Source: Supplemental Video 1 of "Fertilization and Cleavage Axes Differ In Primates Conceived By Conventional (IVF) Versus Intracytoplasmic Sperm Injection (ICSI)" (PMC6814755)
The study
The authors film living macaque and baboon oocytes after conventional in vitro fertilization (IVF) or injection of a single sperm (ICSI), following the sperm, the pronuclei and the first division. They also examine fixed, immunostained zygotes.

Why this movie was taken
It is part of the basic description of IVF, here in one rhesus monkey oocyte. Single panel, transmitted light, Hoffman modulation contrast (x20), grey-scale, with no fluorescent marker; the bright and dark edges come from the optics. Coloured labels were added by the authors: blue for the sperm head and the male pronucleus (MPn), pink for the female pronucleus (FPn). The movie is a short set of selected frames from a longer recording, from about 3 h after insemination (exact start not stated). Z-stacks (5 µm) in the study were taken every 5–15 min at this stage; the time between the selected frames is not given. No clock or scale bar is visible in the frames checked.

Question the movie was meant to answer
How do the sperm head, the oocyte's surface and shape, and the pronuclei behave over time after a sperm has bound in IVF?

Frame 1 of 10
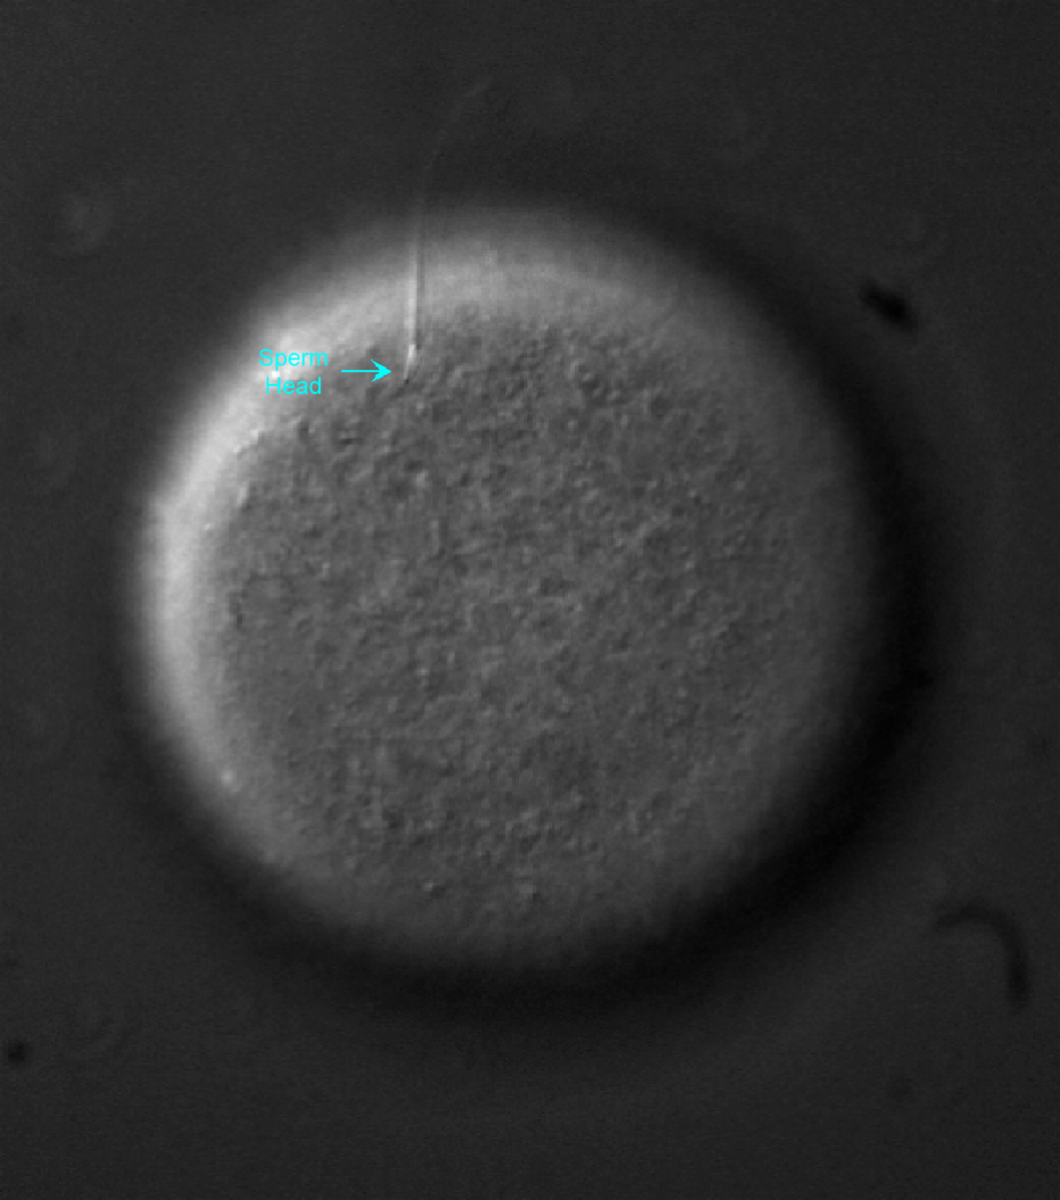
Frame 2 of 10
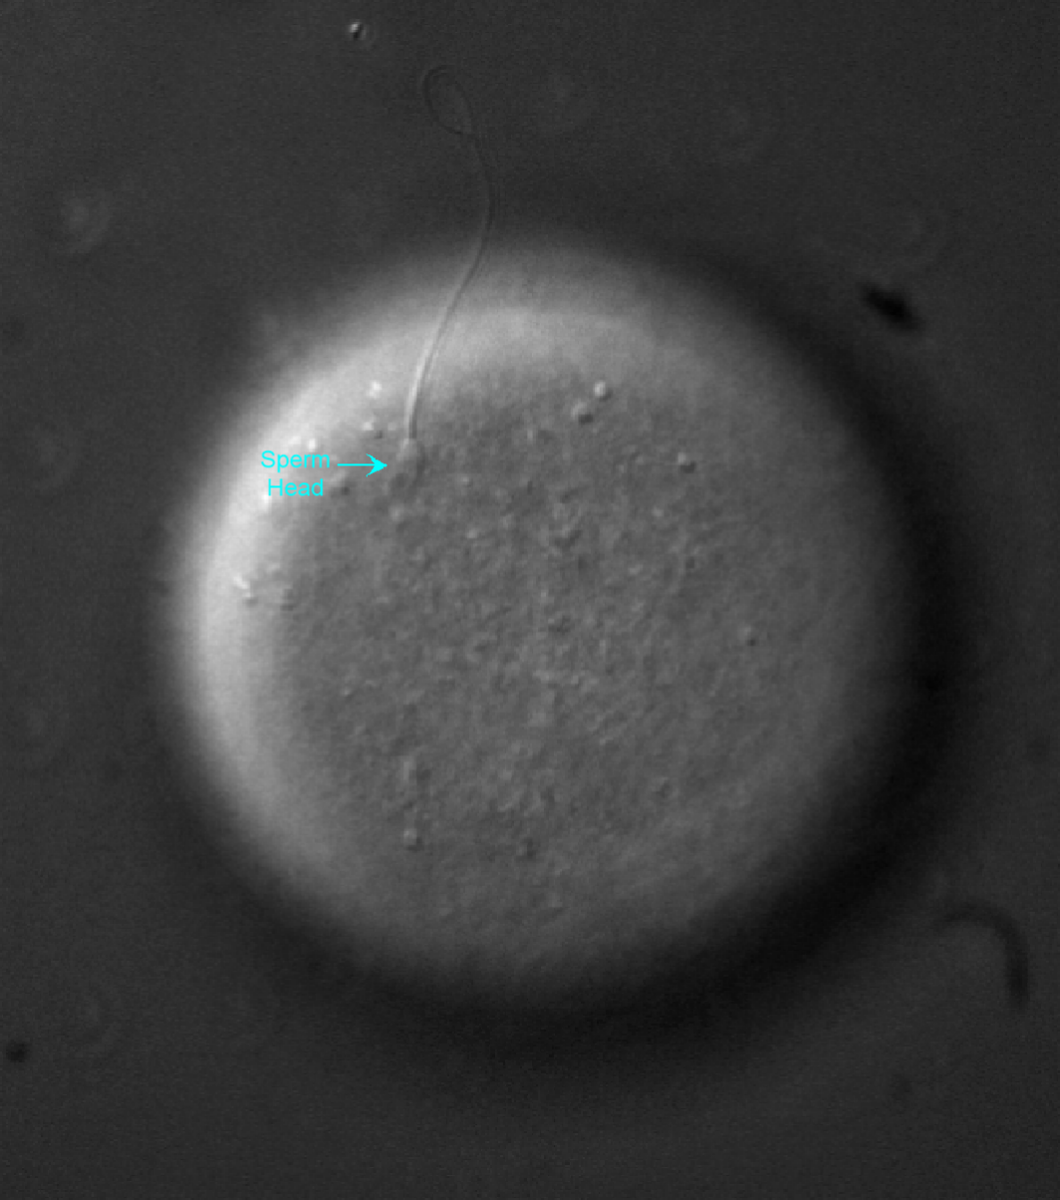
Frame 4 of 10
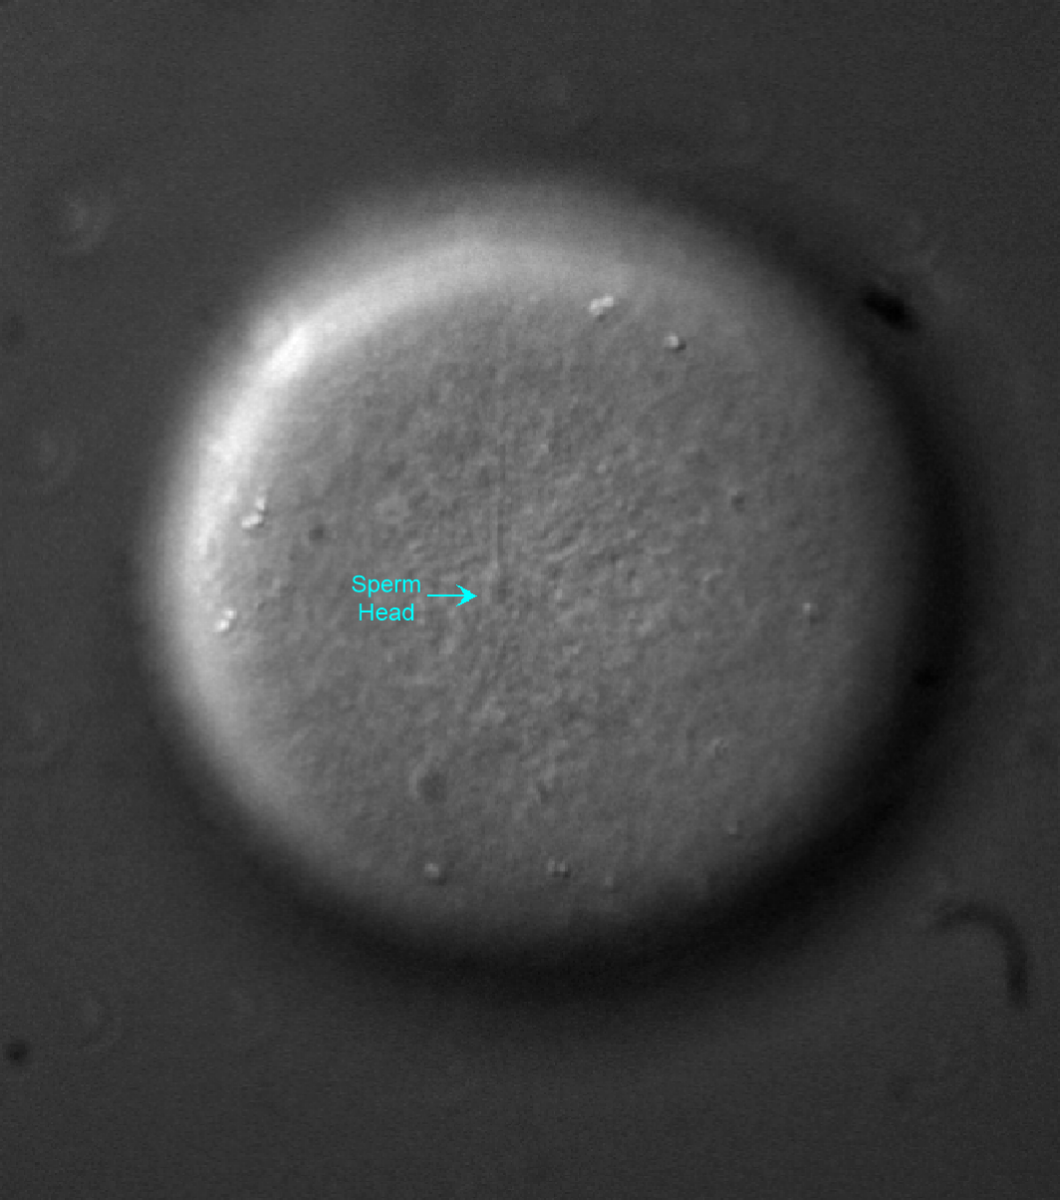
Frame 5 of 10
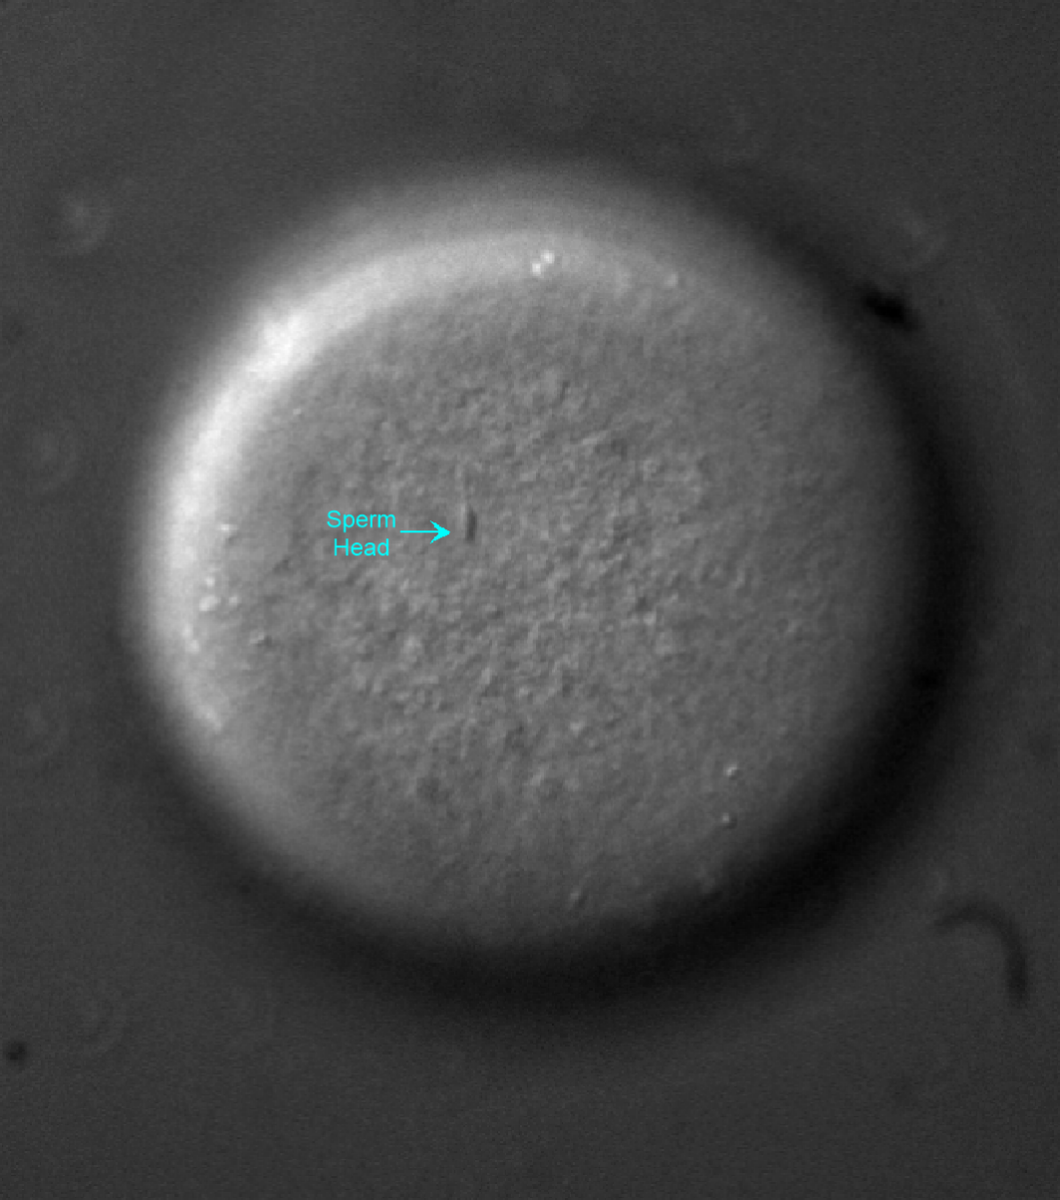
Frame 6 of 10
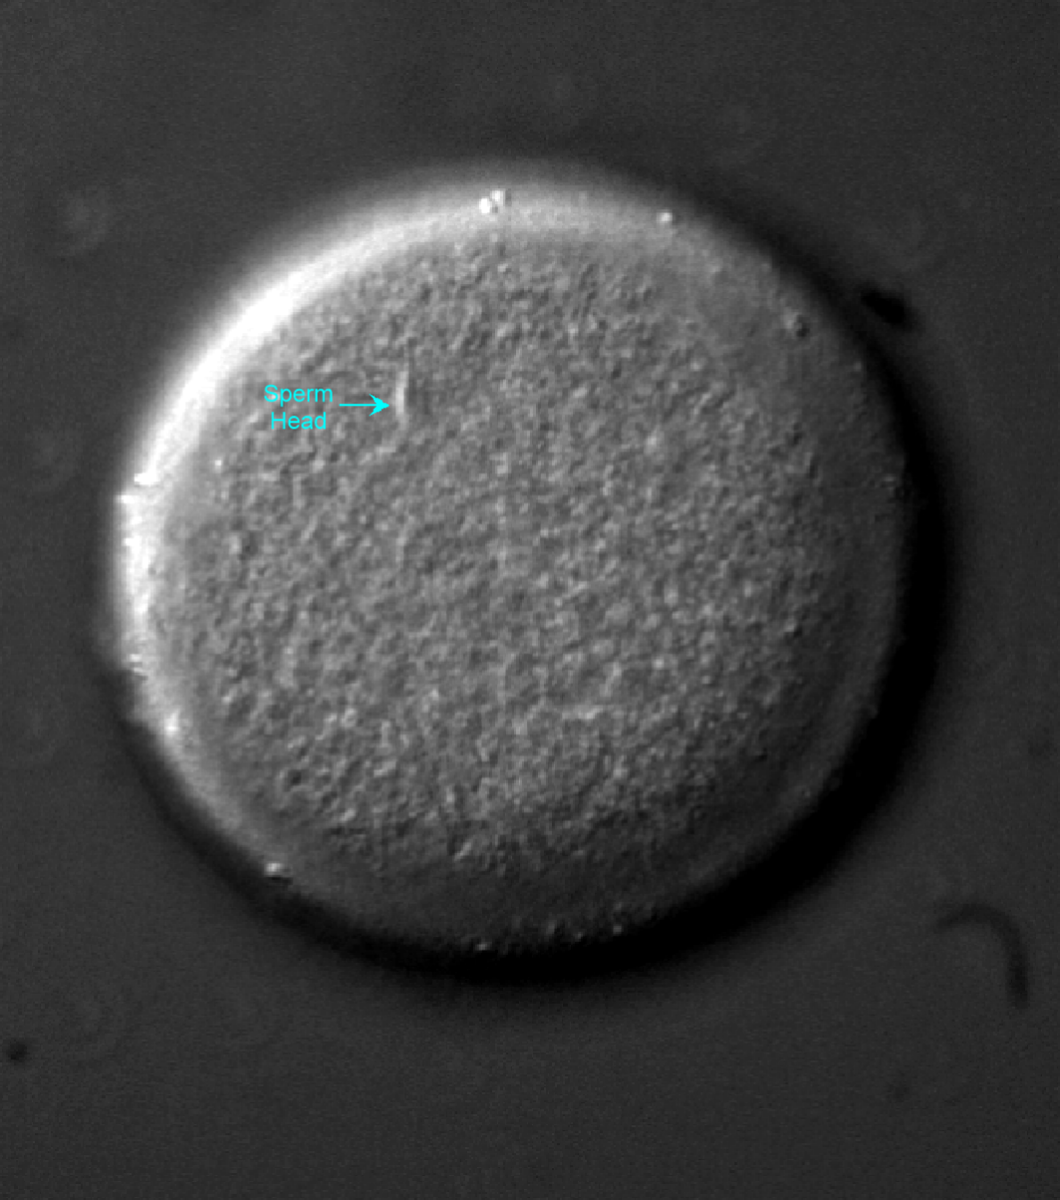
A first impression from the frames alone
The sperm may move inward while neighbouring surface particles move outward, which would argue against simple carriage by the cortex. Seen: the head moves from about half a radius out to near the centre. Two bright particles on the same side in 2 have likely counterparts in 4 at similar angles but farther out, by roughly 6-7 µm at a typical egg size. If they are the same particles, the sperm crosses in the opposite direction to nearby surface. This conflicts with the authors' account of cortical rotation carrying the sperm. Inference: sperm motility, progressive tail engulfment or sliding of the fusion site could move it relative to the membrane; the tail is still free in the intermediate frame. Particle identity is uncertain because focus changes and frame 3 is not on the sheet.

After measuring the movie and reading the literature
Sperm may slip sideways on the egg surface
In one monkey egg and one time interval, the sperm head ended up about 13 µm to the side of where four bright surface specks say the surface should have carried it, but the proposed opposite movement of sperm and specks was not shown.

What is not shown comes first. The idea that sperm and surface specks move in opposite directions from frame 2 to 4 needs the same specks to be recognised in frame 4. That test came out against it: the full set of spots matches no better than decoys, the best trio changes shape, and the four brightest specks fit only to 11°. Specks in a deeper plane of a dome also lie on a wider ring, and Fig 1 shows different specks in different planes at the same hour. Focus was not measured independently, so this stays an inference.

What is seen: in this one egg the head travels from 268 px off centre to 53 px and back to 200 px, after correcting for movement of the egg. The paper reports this path and credits cortical rotation. The two specks named by the first reader do have candidates about 6 and 8 µm farther out in frame 4, of unproven identity.

The frame the reader lacked, frame 3, adds a more limited result. Between 4:00 and 5:45 h all four of the brightest specks in frame 2 fit specks in frame 3 by one rotation, to within 3.6°; random spots did this in 1 of 400 trials. That rotation would carry the head inward, from 235 to about 166 px; the head was found at 181. So here the surface moved inward with the head, as the authors say, not against it. But the head lies 12.7° (10.5–15.0), about 13 µm, to the side of the predicted place. None of the ten alternative triangle matches among the eight brightest spots allows carriage to within 5°; with fourteen spots about 3% do, and rival solutions of equal support give 11° or nearly 30°. The shift is therefore likely but its size is not fixed.

The nearest of the four specks is about 28 µm from the head. A stretching or shearing surface could still carry everything; no mark beside the head could be followed to test this. Whether tail motion, engulfment or membrane flow caused the shift is untested. In mouse, heads slide or pivot before fusion and stop at fusion; the source reports gliding after ICSI. This would be one more case of a known kind, in 1 egg and 1 interval. It repeats in 0 of 2 other movies opened. The original stacks, taken every 5–15 min, could settle it.

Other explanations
1. Non-rigid cortical flow carries everything, head included (about 25%). For: no speck lies close to the head; five hand-linked particles misfit a rigid rotation by 4–8°. Against: the four brightest fit to ≤3.6° while the head is off by 12.7°. Needed test: marks beside the head; none could be re-found.
2. Wrong speck identity or focus explains all (about 20%). For: chance-level whole-set match, rival solutions with 14 spots. Against: quad null 1/400.
3. Rigid cortical rotation alone (about 5%). For: it predicts most of the inward radius change in 2→3 (235→166, observed 181). In 4→5 the head agrees with the fit to 3° (2–4), though particle misfits there reach 8°. Against: 12.7° sideways miss.
4. Tail motility or engulfment moving the head: a possible cause of the shift, untested. In mouse, head movement stops at fusion, which argues against motility if this sperm had fused; fusion time is not visible here.
5. Stage drift or whole-egg translation: excluded as the cause; head-to-doublet distance falls 187→102 px in 2→3.

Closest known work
Nearest: PMC6814755 (source, opened). Same egg and same path; it also reports head gliding after ICSI. Left as new: a sideways mismatch between an IVF sperm head and surface specks, in one egg and one interval.
PMC12894720 (passages opened): mouse heads pivot or slide on the oolemma before fusion, stop at fusion; minutes not hours, different species.
PMC4990900 (passages opened): zona-free mouse eggs, head rotation tangential to the membrane in sperm that did not fuse, and diving and tilt during incorporation; no surface marks in the passages read.
PMC7864974 (passages opened): mouse male pronucleus moved inward by a flattening fertilization cone; later and radial, and the macaque paper reports no cone.
PMC8404465, PMC3463667: search results only, not opened.

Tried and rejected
Automatic outline circle fit: failed on one-sided shading (sd 15–50 px), replaced by low-pass registration plus a centre read by eye from frame 6, with errors of 15–20 px propagated. Whole-set matching: chance level; positive control works only at ≥50% shared spots. Hand-linked particles, rigid fit: misfits to 16° in 3→4. My hand link of the lower speck (408,833→400,817) was replaced by 556,879, which fits the other three. Trio test: 0/150, 1.3% and 12% with top 4, 5, 8 spots, superseded by the quad test. Debris sharpness as a focus gauge: no trend. 4→6 carriage: only two particles, head residual 34° (26–42), inconclusive. Specks beside the head: none could be followed from frame 2 to 3 by eye.

